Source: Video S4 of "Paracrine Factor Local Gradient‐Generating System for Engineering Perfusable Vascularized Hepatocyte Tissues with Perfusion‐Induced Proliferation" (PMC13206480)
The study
The authors build liver tissue in a three-channel microfluidic device. Human endothelial cells (HUVECs) are grown from one channel into a central fibrin-collagen hydrogel, guided by factors released from a fibroblast-loaded gelatin cryogel. Primary rat hepatocytes mixed with HUVECs are then seeded in the opposite channel, against the hydrogel wall.

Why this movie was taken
It is one of two bead tests (Videos S3 and S4) done on day 5 after hepatocyte seeding. The tissue was fixed and stained for CD31 (HUVECs/microvessels) and F-actin, then PBS with 1 µm fluorescent beads was introduced at the inlet of the HUVEC channel. Images are a time-lapse from a fluorescence microscope with a high-speed camera. The colours are not stated for this movie; red is probably CD31, cyan probably F-actin, and magenta probably the beads. Single panel; no clock, scale bar or labels are visible in the frames supplied. Frame interval and channel orientation are not given.

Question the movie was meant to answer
Where are the beads seen, and how, if at all, do they move relative to the stained structures?

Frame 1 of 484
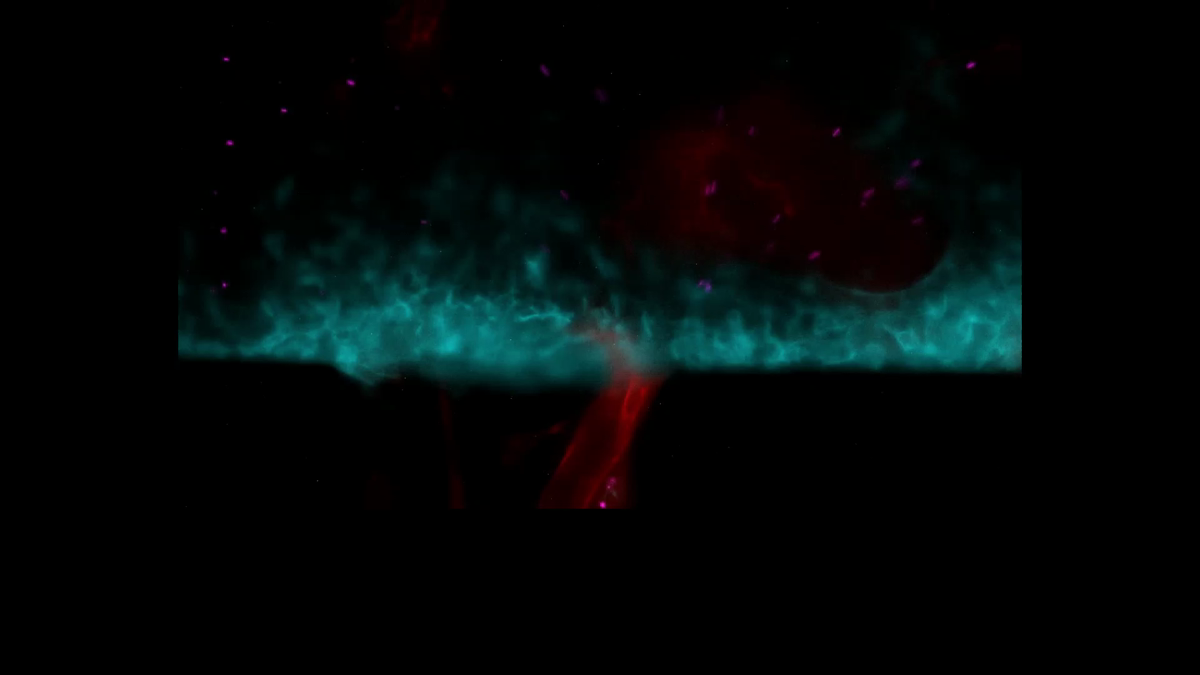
This is a small engineered liver tissue in which endothelial cells (HUVECs) should form tubes through a fibrin-collagen gel and link with a hepatocyte layer packed against the gel wall. In living liver, such vessels carry blood past hepatocytes, which are rich in actin beneath their membranes, especially around bile canaliculi. Here the cells are fixed, so they can neither contract nor respond. The 1 µm beads instead test whether a hollow path from the HUVEC channel exists, since bead motion would come from fluid flow or diffusion.

A dense F-actin band with a sharp edge is probably the hepatocyte-rich tissue at the gel wall. A thick CD31-positive vessel, probably in the gel, meets the band and seems to continue into it, with brighter margins that suggest a hollow tube. Several beads lie within its outline, consistent with an open lumen. On the band's other side, a large rounded region with faint CD31 signal and a thin F-actin rim may be an endothelial-lined cavity, though it is out of focus. Beads lie over it and more widely on that side, probably the hepatocyte channel. Some look elongated, from motion or defocus. One frame cannot show whether they crossed through the vessel or arrived another way.

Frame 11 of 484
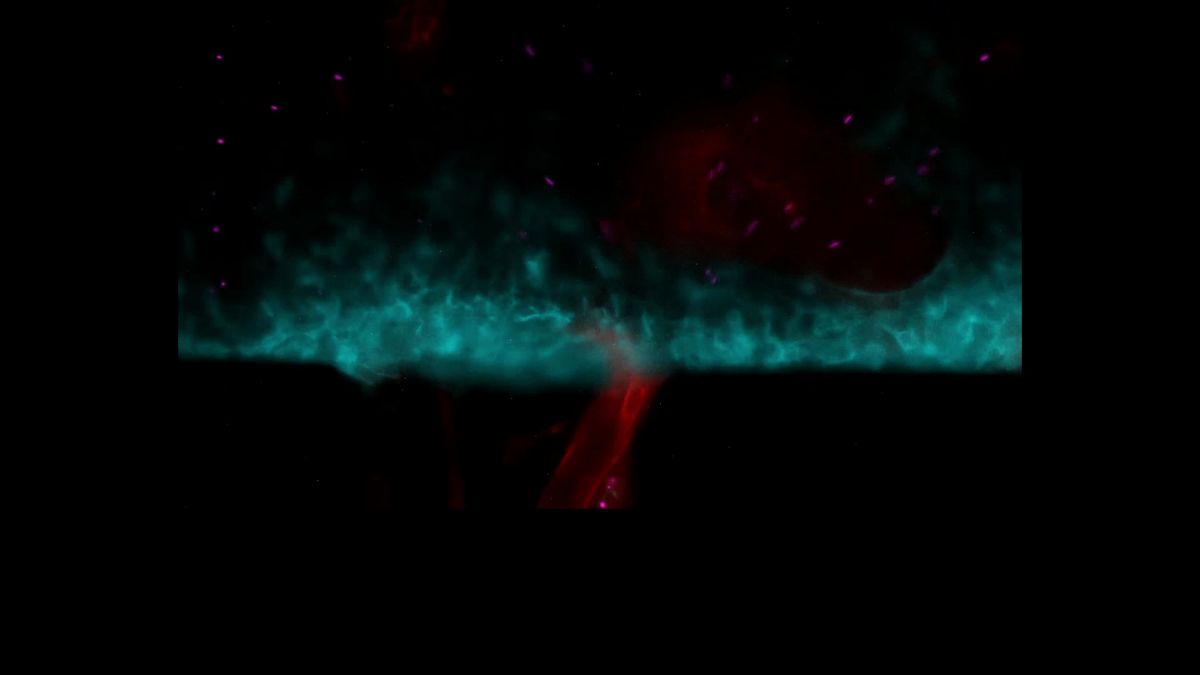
Fluid is spreading through the space beyond the hepatocyte-rich band, carrying the beads outward in a fan. Beads to one side drift one way, those over the CD31-positive region drift the other, and those between move straight away from the band. Traced back, their paths converge roughly where the vessel enters the F-actin-rich tissue. The beads nearest that area generally travel farthest, and distant ones slow down, as expected when fluid leaves a small outlet and spreads over a widening front. This coordinated drift rules out diffusion as the main cause.

New, mostly faint beads appear near the origin, probably carried up into focus. The likely source is a vessel opening into the hepatocyte channel, driven by pressure from the HUVEC side, but no bead is seen crossing the band, so a leak along the gel wall remains possible.

The beads in the vessel stay put, so they are probably stuck to its wall and are weaker evidence for an open lumen than I suggested. The bead drift comes in steps because the picture is renewed only every fifth frame, not because the flow is pulsed.

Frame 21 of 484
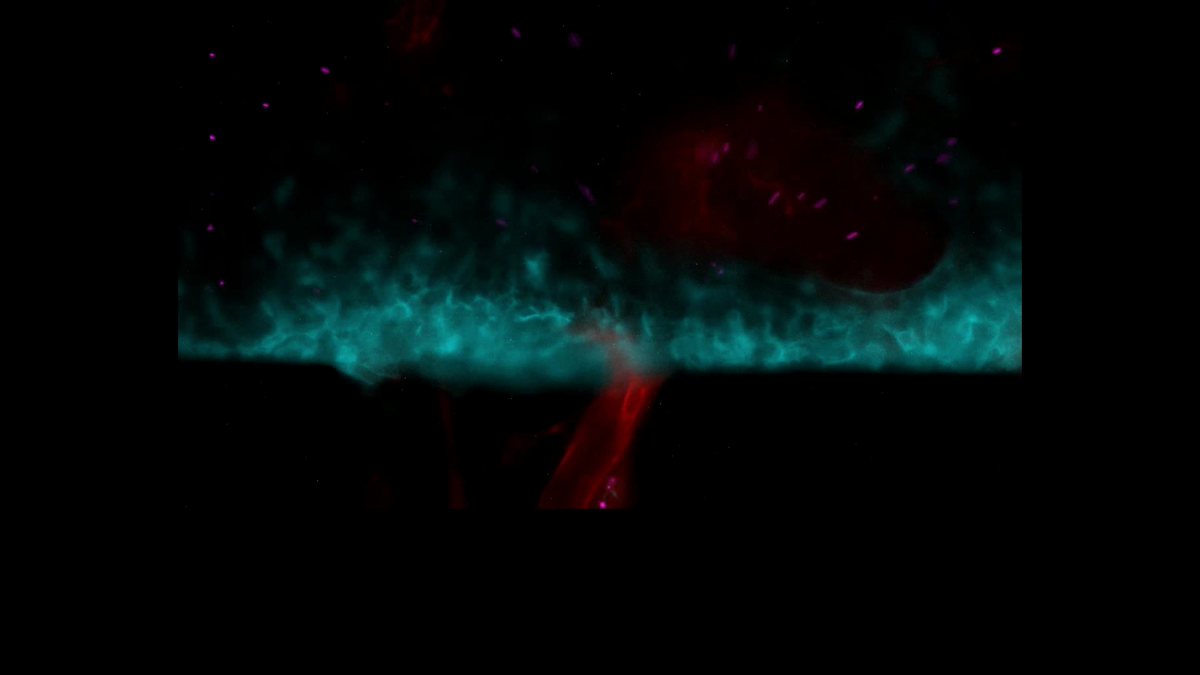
The flow continues in the same fan, so pressure is still pushing fluid through the hepatocyte side. Neighbouring beads now show a clear spread of speeds: over the CD31-positive region, some sharp, small beads advance less than half as far as blurrier ones beside them. This fits laminar flow, with faster fluid toward mid-channel and drag near surfaces, and the beads riding at different depths. A bead pair close to the F-actin-rich tissue also creeps, although it lies near the source, probably in such a slow layer.

The fan passes across the rounded CD31-positive region without bending at its edge, so if that is an endothelial-lined cavity, it does not visibly confine these beads. Their paths trace back to a spot inside the tissue almost straight ahead of the vessel, along the line it follows through the gel, whereas the visible CD31-positive extension bends the other way. A branch that keeps the vessel's course but is out of focus or weakly stained would explain this; a gap beside the bend would too. No bead is seen crossing, and those inside the vessel remain stuck.

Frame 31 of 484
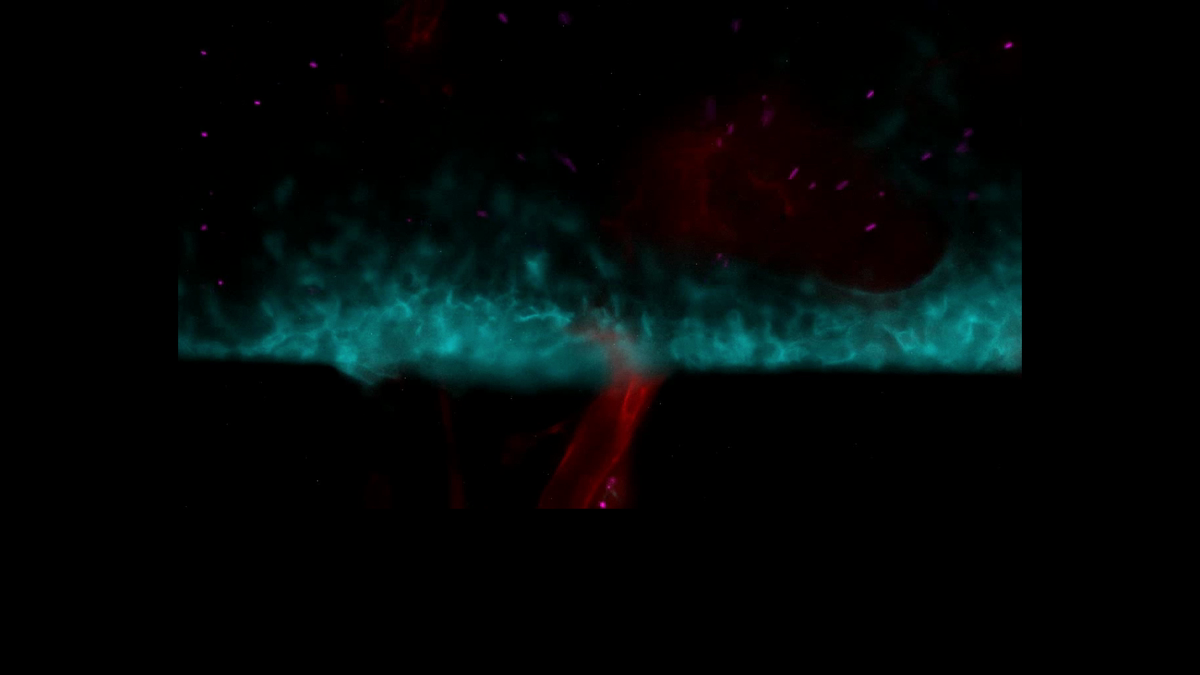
The fluid keeps spreading steadily from one small source, and bead speeds now say more about how it spreads. The fastest beads at each distance slow roughly in inverse proportion to their distance from the source. That is the expected pattern when a steady point source feeds a shallow channel, so viscous, sideways spreading explains the wide fan better than the momentum of a jet does. Beads advance by nearly equal amounts at each visible step, so the driving pressure is probably constant.

The paths still converge within the F-actin-rich tissue close to the vessel's entry, not along the whole gel wall. This favours a single local outlet, but a vessel opening and a local leak would look alike. Far along the tissue edge, a bead barely moves, probably because nearby cells or the channel surface slow the fluid. The beads inside the vessel remain stuck, and none is seen crossing.

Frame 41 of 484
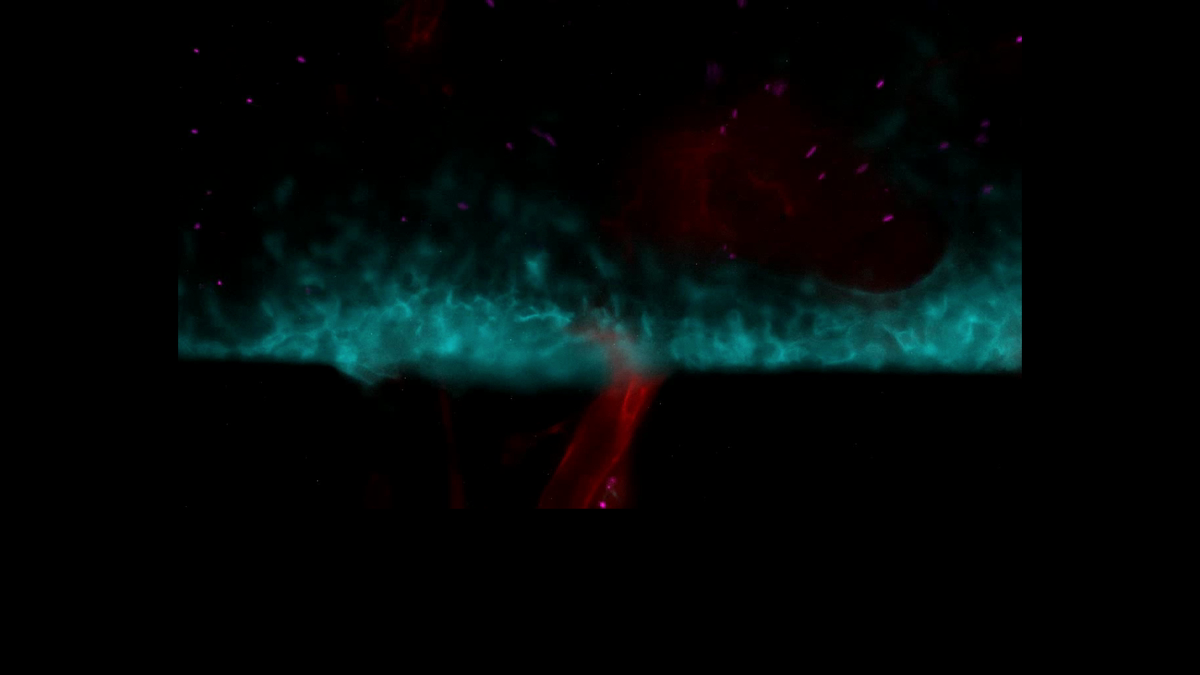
The pressure-fed flow keeps pushing outward through the hepatocyte side. One overtaking now shows its layering directly: beyond the CD31-positive region, a blurred bead draws level with a sharper one that was ahead of it, covering about three times the distance. Side by side in the plane, they probably sit at different depths, with the slower bead nearer a cell or channel surface. Many beads look stretched along their own path, which supports motion streaking as the main cause, while the broadest ones are probably defocused too. One slow bead dims as it advances, probably leaving the focal plane.

The paths still converge beside the vessel's entry, but no clear new bead emerges there and others leave the field. So this interval shows fluid entering locally, not beads being delivered: incoming fluid could simply be displacing beads already in the channel. The fixed tissue does not deform, and the beads in the vessel stay stuck.

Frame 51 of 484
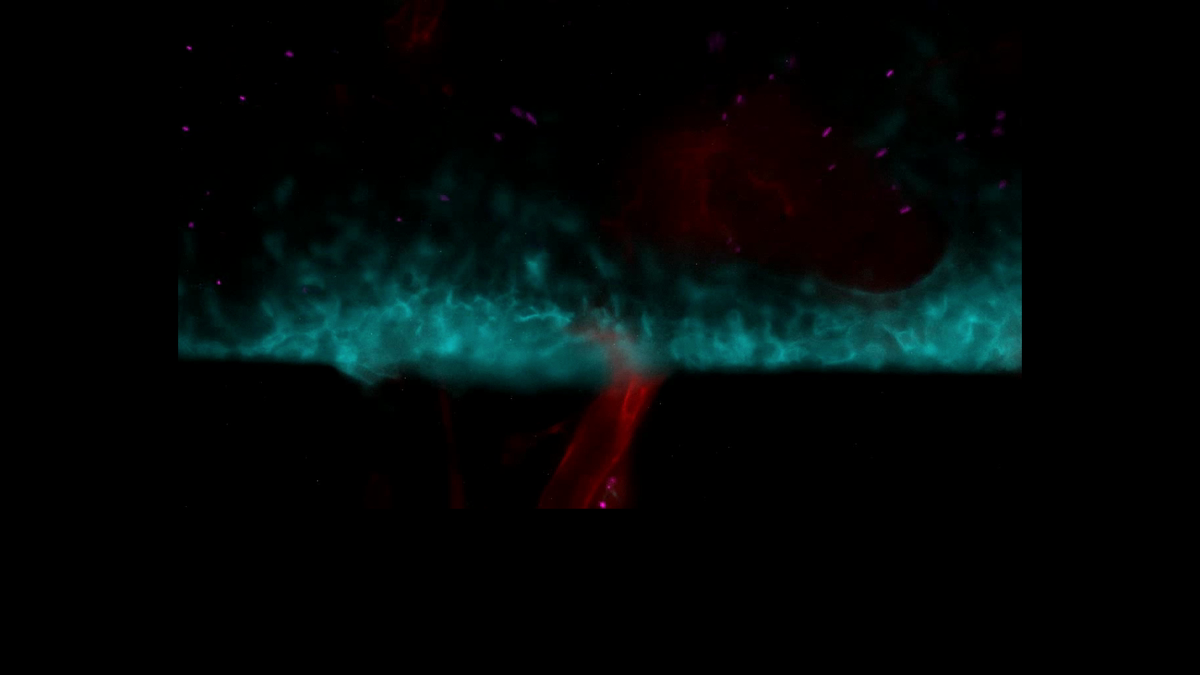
Fluid is still entering from the same local source, but over this interval it brings no visible beads, so the space just outside the F-actin-rich tissue is being cleared. The moving beads near the source have advanced outward and none has replaced them. Only the slow pair by the tissue remains close in, and it fades as it creeps, probably leaving the focal plane. The incoming fluid may carry beads only intermittently, perhaps because some are held upstream; very fast or defocused ones could also be missed.

At matching distances, the fastest beads to either side of the source move at broadly similar speeds. This suggests that the hepatocyte channel is open in both directions and that the rounded CD31-positive region adds little resistance at these depths. Above that region, a blurred bead overtakes a sharper one, again fitting layered flow. The vessel's beads remain stuck, so the route through the tissue is still unproven.

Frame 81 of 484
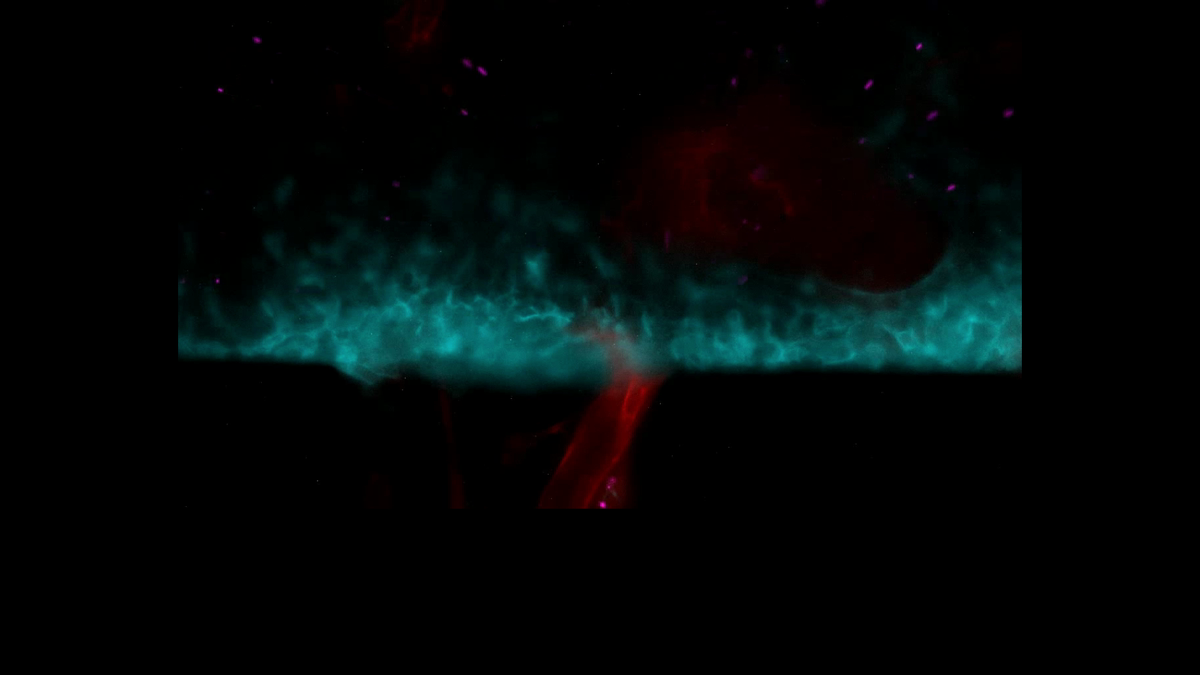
Fluid leaving the local source is carrying beads again, so the clear space just outside the F-actin-rich tissue was a gap in bead supply, not a loss of flow. Late in the interval, faint, blurred beads appear close to the source: one streaks straight away from the tissue, one lies low beside it, and one has already overtaken the slow pair over the CD31-positive region. The streaks point back to the same small area beside the vessel's entry. This weakens my idea that incoming fluid only displaces beads already in the hepatocyte channel. Beads probably arrive through the outlet at a depth outside sharp focus, although mixing from other depths near it remains possible.

The slow pair is still visible and has moved outward, so its earlier fading did not mean it was leaving view. Older beads keep spreading outward steadily, fitting constant pressure. No bead can be followed through the tissue, and those in the vessel remain stuck, so vessel opening and leak are still unresolved.

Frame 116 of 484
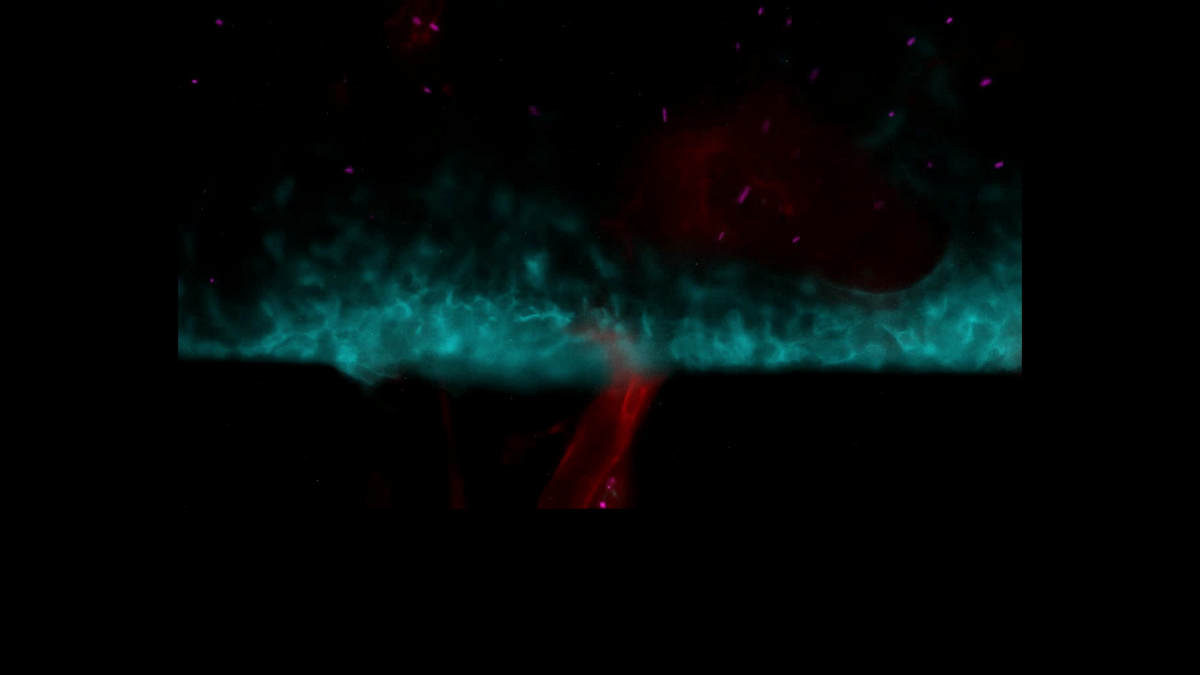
Fluid from the local source is now delivering beads repeatedly, so supply has recovered rather than produced a single straggler. New beads head straight away from the F-actin-rich tissue, over the CD31-positive region, and faintly toward the opposite side. Their paths still converge in the tissue just beside the vessel's entry, which makes chance mixing of beads already in the hepatocyte channel less likely.

Two beads that were faint near the source, one moving straight out and one skirting the tissue, become sharper as they travel. Probably they leave the outlet at another depth and are carried toward the focal plane. Over the CD31-positive region, later arrivals travel at very different speeds; one bright streak passes another new bead and the creeping pair, as expected if they entered different fluid layers.

The direct bead slows as it moves outward, fitting continued spreading. Beads inside the vessel stay stuck and none is seen crossing, so a CD31-lined opening remains plausible, but a leak is not excluded.

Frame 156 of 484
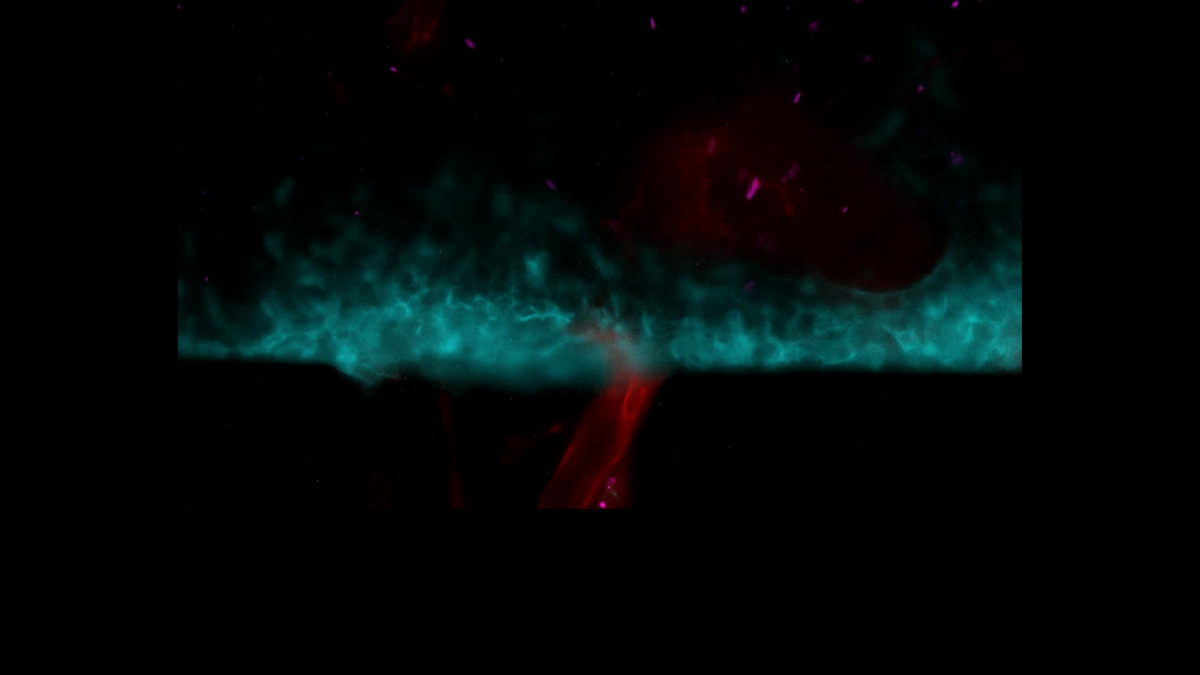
The local source keeps delivering beads, and its flow now looks stable enough to send successive beads along the same route. Over the CD31-positive region, a bright streak replaces one that has moved well outward, following almost the same line. In fixed tissue, an outlet that keeps its shape under constant pressure should give such repeatable streamlines.

Another new bead heads the opposite way, and its path traces back to the same area, in the outer F-actin-rich tissue to one side of the vessel's entry. Most arrivals, however, pass over the CD31-positive region, including faint, blurred ones close to the tissue. Beads probably enter unevenly across the outlet, since flow continues on both sides. A blurred bead catches a slower, sharp one beyond that region, again fitting layered flow.

The vessel's beads remain stuck and no crossing is visible, so repeatable delivery supports a lasting opening but cannot show whether endothelium lines it.

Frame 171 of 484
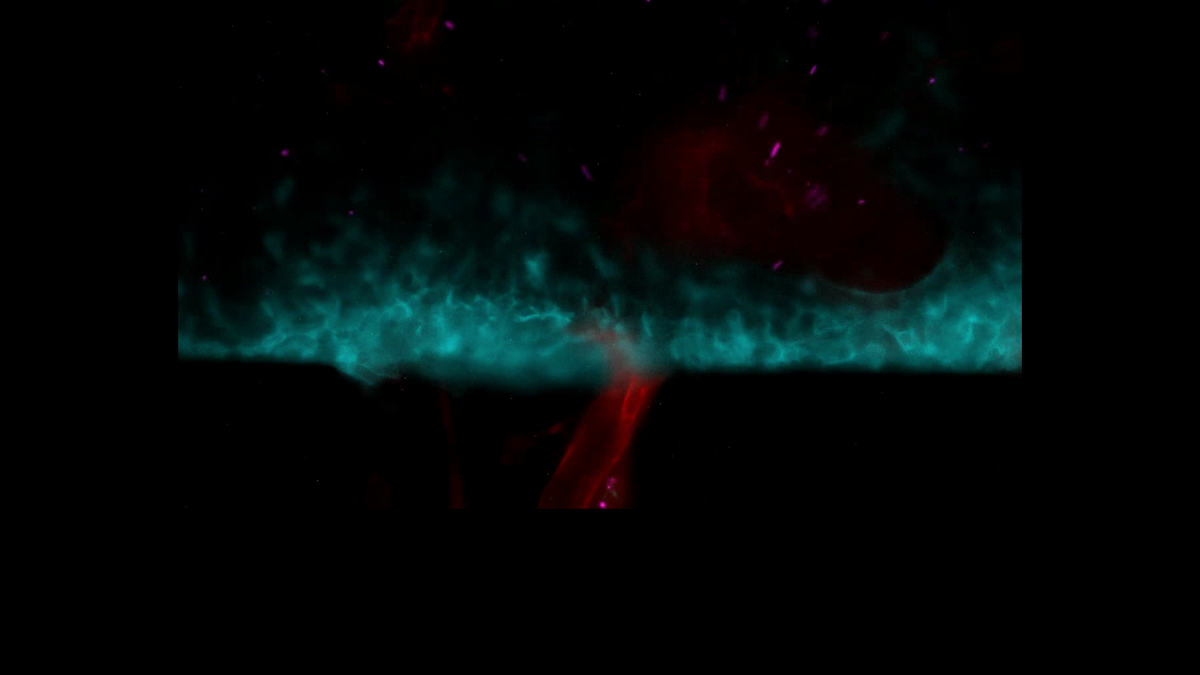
Fluid from the local source is still carrying beads outward, now visibly on both sides of the outlet. A faint bead just outside the F-actin-rich tissue becomes a clear streak as it moves away from the CD31-positive region, while an older bead further along that side fades. Another bead, skirting the tissue beneath the region, sharpens as it travels. Flow is probably carrying beads through the focal plane in both directions, so the earlier bias in arrivals is partly about what was in focus.

Layering is strong: over the CD31-positive region, the bright streak covers about five times the distance of tiny sharp beads it passes, and a very blurred bead seems faster still, though it is lost briefly.

On the gel side, clear beads lie only within the vessel outline and remain stuck. This argues against broad seepage through the gel, which 1 µm beads would probably not penetrate anyway, but not against a gap beside the vessel. No crossing is seen.

